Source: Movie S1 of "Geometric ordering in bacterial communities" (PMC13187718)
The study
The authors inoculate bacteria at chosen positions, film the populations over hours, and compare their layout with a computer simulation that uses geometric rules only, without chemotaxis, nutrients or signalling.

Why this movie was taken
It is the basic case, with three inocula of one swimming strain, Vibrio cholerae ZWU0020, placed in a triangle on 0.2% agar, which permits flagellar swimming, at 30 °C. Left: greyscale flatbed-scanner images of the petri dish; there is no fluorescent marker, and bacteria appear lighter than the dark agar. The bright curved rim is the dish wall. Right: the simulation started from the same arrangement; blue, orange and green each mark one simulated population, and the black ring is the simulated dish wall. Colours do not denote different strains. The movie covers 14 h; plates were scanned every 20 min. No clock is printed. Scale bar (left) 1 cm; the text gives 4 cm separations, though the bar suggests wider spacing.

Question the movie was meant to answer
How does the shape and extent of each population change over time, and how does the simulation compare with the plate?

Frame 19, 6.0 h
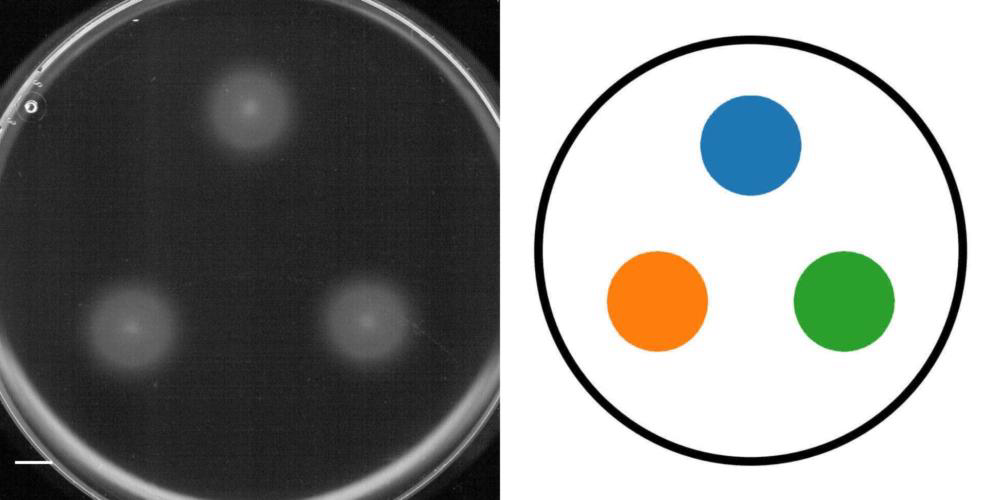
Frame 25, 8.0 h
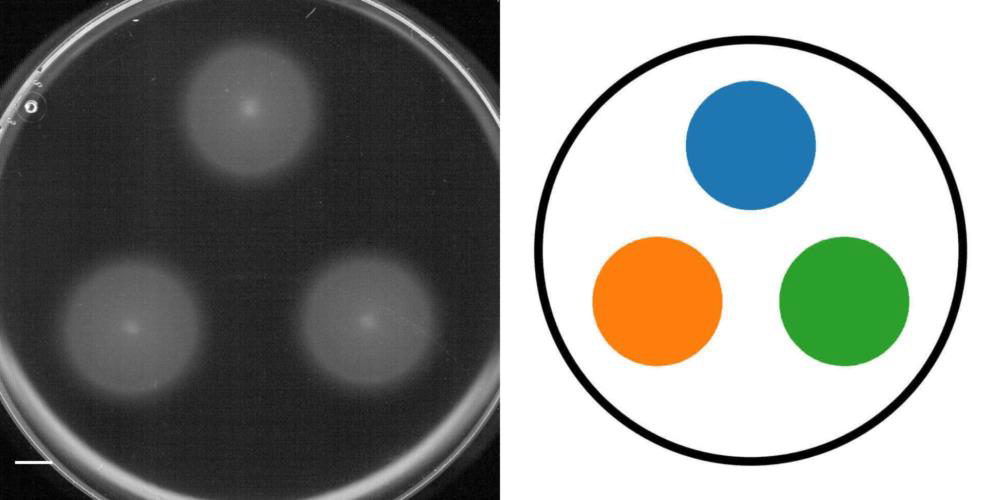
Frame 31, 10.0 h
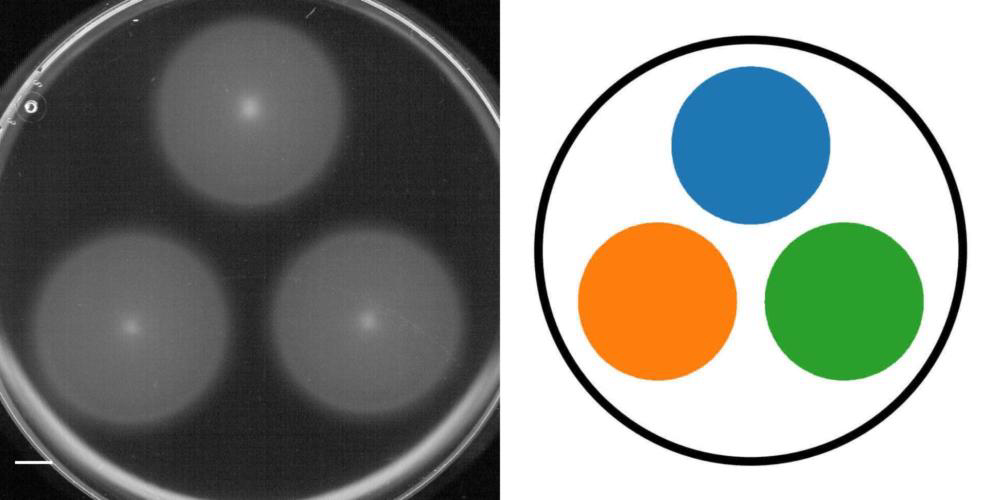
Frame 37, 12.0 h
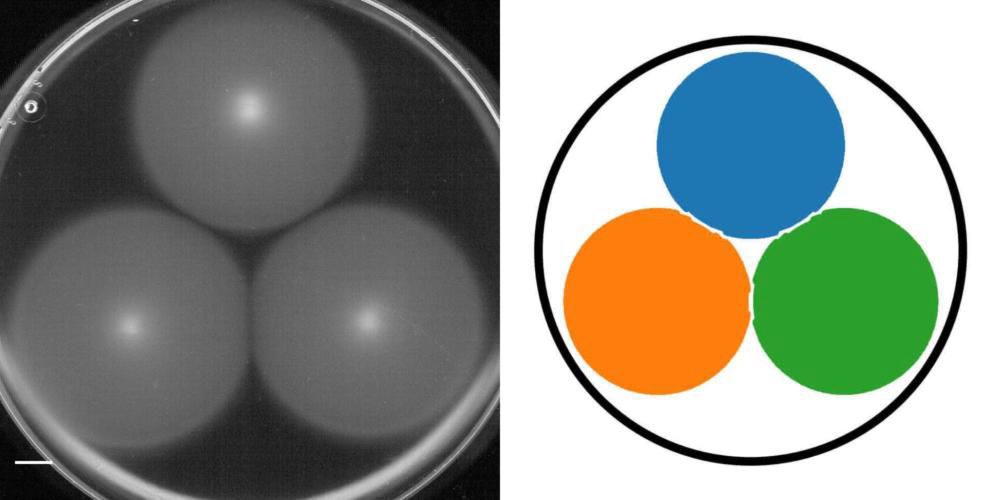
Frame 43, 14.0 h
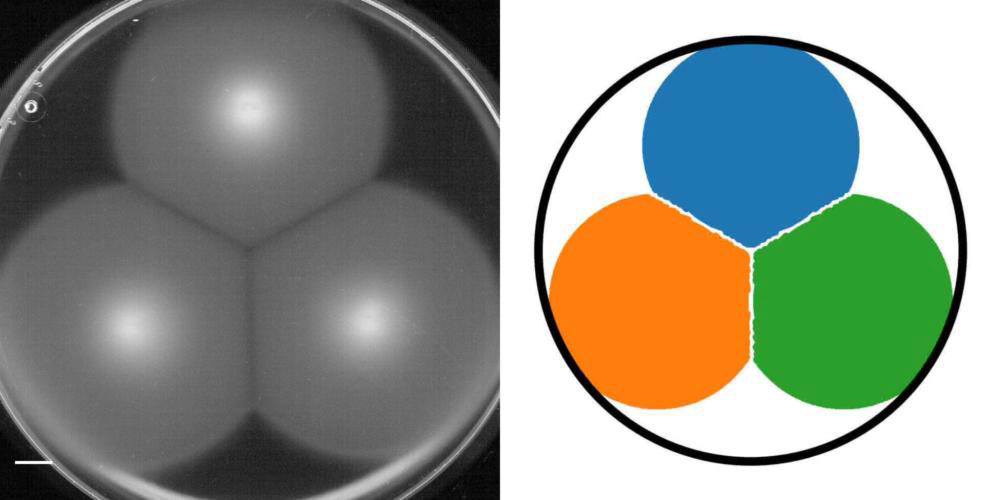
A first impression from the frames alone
A second, late phase of brightening spreads outward from each founding site, possibly set by how long ago the front passed. Seen: the interior is a nearly level plateau until about 9 to 10 h. The centres then brighten, mildly at 10 to 11 h and strongly at 12 to 14 h, and a graded halo widens around each while the front is already far away. It begins before siblings meet at about 11.7 h, and agar outside the populations does not brighten, so neither contact nor scanner exposure is an obvious trigger. Known: an expanding front normally leaves cells limited by nutrients or oxygen, so a large later rise is not predicted by a simple travelling front, and the uniform simulated discs cannot show it. Inference: the halo may be a second wave that starts a fixed time after the front passes each point. Candidates are a switch to excreted products such as acetate, oxygen-limited growth at the agar surface, autoaggregation or biofilm, or a change in cell shape or lysis that alters scattering without adding cells.

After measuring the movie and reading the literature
Swimming colonies brighten again behind their spreading front
In five of five swimming colonies, on two plates and in three species, brightness almost stops rising after the front passes and hours later rises strongly again, and this second rise sweeps outward behind the front at 0.8 to 1.5 times its speed.

Two tests needed for the strongest reading went against it or cannot be run. If each place ran a fixed timer started by the front, delay would be equal at every radius. That is the best fit in only 1 of 5 populations, and a plain outward wave with its own speed fits as well or better in 5 of 5, with one more free parameter. Whether the light comes from more cells needs counts and sections, which a scan cannot give.

What is seen is robust. In 3 of 3 Vibrio cholerae colonies brightness rises fast as the front passes (26-30 grey levels per hour), slows to 2-4, and later rises at 22-25. Near the inocula it goes from 84-91 at 9 h to 171-180 at 14 h, while bare agar drifts by 7-8 and few pixels saturate.

The second rise travels. A common clock fails in 5 of 5 (errors 14-41 levels). V. cholerae onset follows front arrival by 6.0-6.5 h on average, but slopes of onset against arrival are 1.09, 0.78 and 0.82, so the delay is not constant. Contours do not slow as diffusion from the founders would.

Movie S3 adds one Plesiomonas and one Aeromonas colony on one plate. Their fronts move at 27 and 10 px/h and their second rises at 40 and 11. Slow intervals centre near 3.5 and 1.5 h of local age, at different grey levels in the same scan, so a display curve does not explain both. On the side facing Plesiomonas, Aeromonas brightens 0.3-0.5 h early at 66 px, a modest neighbour effect or overlap. Non-motile pellicles in S2 show no comparable second rise in 3 of 3 colonies, a weak negative because they may be near their ceiling.

The cause is untested. Delayed growth of cells left behind is simplest. A slow line plus an exponential with doubling near 0.9 h fits as well as a switch, so no switch is required. Oxygen, carbon source, aggregation and a second migrating wave remain.

The source paper pictures bright late cores in Figs 1A and 3C; Fig. S1 shows overlays only, and passages read do not mention them. A growing wake behind a swimming front is known, as summarised in PMC9491160; the primary paper was not readable. What remains new is the long slow interval, its measured outward travel and its different length in these three species. I score it as a new case of a known kind.

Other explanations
1. Second wave with its own speed (for example migrating or accumulating cells). For: fits as well as or better than strict local age in 5 of 5. Against: its speed stays near each species' front (ratio 0.8-1.5). In round colonies distance and arrival are almost collinear; sector slopes 0.94-1.12 rest on arrival spreads of only 0.05-0.10 h and r 0.3-0.7. Not excluded, about 35%.

2. Small subpopulation growing exponentially throughout, no switch. A slow line plus exponential (doubling 0.86-0.95 h, rms 1.2-1.4) fits as well as a switch at 6.5-6.7 h (rms 1.1-1.5). Not separable, about 40% as the form of the rise.

3. Scattering change through cell shape, aggregation or biofilm without more cells. Not testable by scan, about 20-25%.

4. Oxygen/CO2 limitation or acid and overflow products in TSB. Plausible, untested.

5. Neighbour effect. In Aeromonas, the side facing Plesiomonas reaches 80 grey earlier: 2.4 h after arrival against 2.7-2.9 h elsewhere at 66 px, though not clearly at 30-50 px. Modest; overlap of the two populations may add light. It cannot start V. cholerae cores, which brighten before contact.

6. Tone curve. For: plateaus lie at similar grey. Against: within one S3 scan the slowest step is at 74 grey in Plesiomonas and 62 in Aeromonas; at 78 grey the rates are 8 and 20/h. About 5%.

7. Founder-only process or diffusion: the inner 9-18 px do depart from the others, but contours do not slow. About 5%.

8. Gain drift or glare: 7-8 and at most about 4 grey against more than 100. About 2%.

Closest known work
Nearest opened: PMC9491160, E. coli in soft agar, citing Cremer et al. 2019 and Koster et al. 2012: the front advances and cells left behind grow until nutrients run out, a 'growing wake' with old cells inside. Same: interior growth after front passage. Left as new: a long slow interval before the second rise, its measured travel, and its different length in three swimming species.
PMC6883170 (Cremer et al. 2019): tried, not in the open collection. Probably the true nearest, so this remainder may already be there.
PMC4106075 (opened): liquid cultures, later-stage growth after oxygen depletion governed by CO2 escape and surface-to-volume ratio; V. cholerae responds but does not fit their model. No space or front.
PMC8903832 (opened): E. coli in porous media; oxygen-limited inner cells lose fluorescence after a 2 h delay. Local time since depletion, opposite sign.
PMC12114501 (opened): H. pylori soft-agar gaps, non-spiral aggregates in the interior, no timing.
PMC12873837 (opened): chemotactic fronts, no late wake rise in passages read.
PMC8759663, PMC6959979: listed only.

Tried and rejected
Rejected: common clock trigger (5 of 5); diffusion from founders; gain drift, saturation, repeated frames; glare and a single tone curve; contact as trigger.
Came out against my first reading: strict local age is the best b in only 1 of 5 and a free-speed wave does as well or better in 5 of 5; onset-versus-arrival slopes 1.09, 0.78, 0.82 have intervals excluding 1; the Aeromonas side facing Plesiomonas runs 0.3-0.5 h early at 66 px; the inner 9-18 px depart.
Undecided: switch against slow seed; sector anisotropy. Radius-only predictor gave no values.
Cannot be run here: cell counts by radius, depth sections, oxygen, mutants.
Ten searches gave few relevant hits; Koster 2012 not found, Cremer 2019 not open, so absence in print is weak evidence.

